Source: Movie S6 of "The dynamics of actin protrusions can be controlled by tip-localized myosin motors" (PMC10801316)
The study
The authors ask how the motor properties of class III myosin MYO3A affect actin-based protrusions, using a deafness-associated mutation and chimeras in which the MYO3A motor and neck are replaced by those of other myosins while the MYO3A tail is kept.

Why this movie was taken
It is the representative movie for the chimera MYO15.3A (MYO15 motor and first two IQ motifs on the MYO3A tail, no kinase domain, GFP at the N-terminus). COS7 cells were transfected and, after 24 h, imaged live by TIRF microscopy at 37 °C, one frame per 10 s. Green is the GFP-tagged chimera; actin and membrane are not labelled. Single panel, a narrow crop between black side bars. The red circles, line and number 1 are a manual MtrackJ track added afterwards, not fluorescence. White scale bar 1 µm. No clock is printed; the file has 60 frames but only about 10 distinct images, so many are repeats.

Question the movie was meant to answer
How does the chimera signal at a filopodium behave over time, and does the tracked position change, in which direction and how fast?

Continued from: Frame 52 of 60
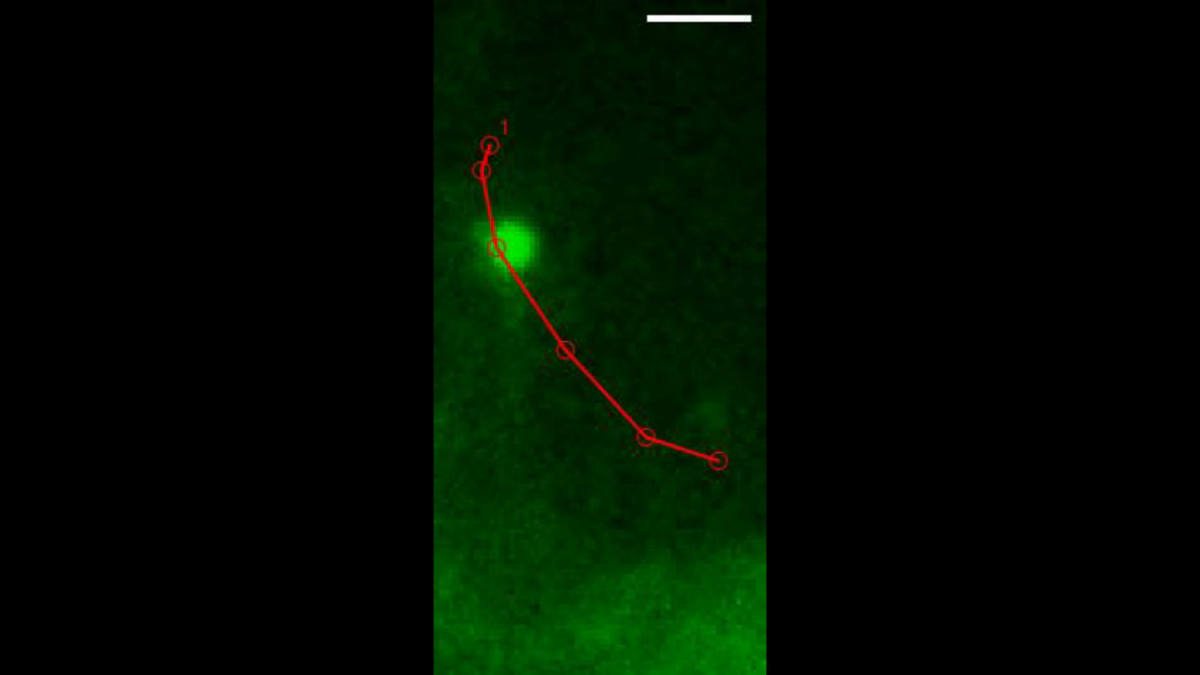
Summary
A filopodium lengthens when actin assembly at its tip outpaces rearward flow of the bundle. Barbed-end-directed myosins stay at the tip when walking and binding outpace flow and detachment. Times assume one 10 s step per distinct image, because the file repeats frames.

At 0 s the chimera formed a compact patch near the probable cell margin. Over 0–50 s (frames 1–28) its front travelled outward, fastest at 10–30 s (about 110–118 nm/s) and then slowing to 26 nm/s. The chimera alternated between patch and rod, ending as a tip cap with a trailing shaft. At 60 s (frame 34) extension had stopped and the chimera was mostly at the tip, with less than half the previous total signal. From 60 to 90 s (frames 34–52) the tip pool moved back about 0.7 µm at 20–25 nm/s. It dimmed further at 70 s, then brightened in both later images while the shaft faded.

Assembly probably fell below rearward flow after 60 s. Actin and membrane were unlabelled, so this is inferred.

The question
The movie answers this partly. The chimera stays with an apparent filopodial tip, and the tracked position clearly changes. It moves outward and sideways along a path of about 4.1 µm, averaging 81 nm/s over five presumed 10 s steps (frames 1, 4, 10, 16, 22 and 28). The component away from the cell is about 3.0 µm, or 60 nm/s. The track then ends, and frames 40–52 show slow, untracked retraction. A faint spot outside the cell stays fixed throughout, so stage drift does not explain the motion.

The track rate is not a clean elongation rate, because the shaft also swept sideways. Nor is it motor stepping speed: it is far below the roughly 470 nm/s at which a MYO15 motor moves actin in vitro (PMC11754657). One filopodium cannot show that the MYO15 motor caused or set the pace of growth; the paper's other constructs are also shown as single examples.

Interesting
1. The shaft's visible rear shifted roughly 1 µm along the margin between frames 10 and 40, so tip tracking could overestimate growth. Extrapolating the shaft to the cell margin gives a length of about 2.6 µm at frame 10 and 4.2 µm at frame 28, a gain of 1.6 µm against 2.2 µm of track, then about 3.4 µm at frame 52. I am moderately sure, since the base is inferred and TIRF hides lifted parts. Actin and membrane labels, with length measured from base to tip, would test it.

2. Tip chimera brightened during retraction (frames 46–52). The MYO10.3A example (Movie S5) did the same: after its track ended, its tip pulled back about 1 µm and grew brighter overall. Tip motor abundance may be insufficient for growth, with actin assembly limiting, even though the MYO15 motor can itself promote actin nucleation in vitro (PMC11754657). Retraction is fairly certain; the explanation is a guess, because tip height alters brightness. Co-imaging the chimera with an actin elongation factor such as VASP or a formin, plus a volume-filling dye to correct for height, would test it.

3. A faint spot just beyond the starting patch stayed nearly fixed in all ten distinct images while the filopodium moved away. It could be an adhesion, membrane left on the substrate, or background. I have low confidence in its identity. Membrane and adhesion markers (for example paxillin), with photobleaching to test chimera exchange, would distinguish these.

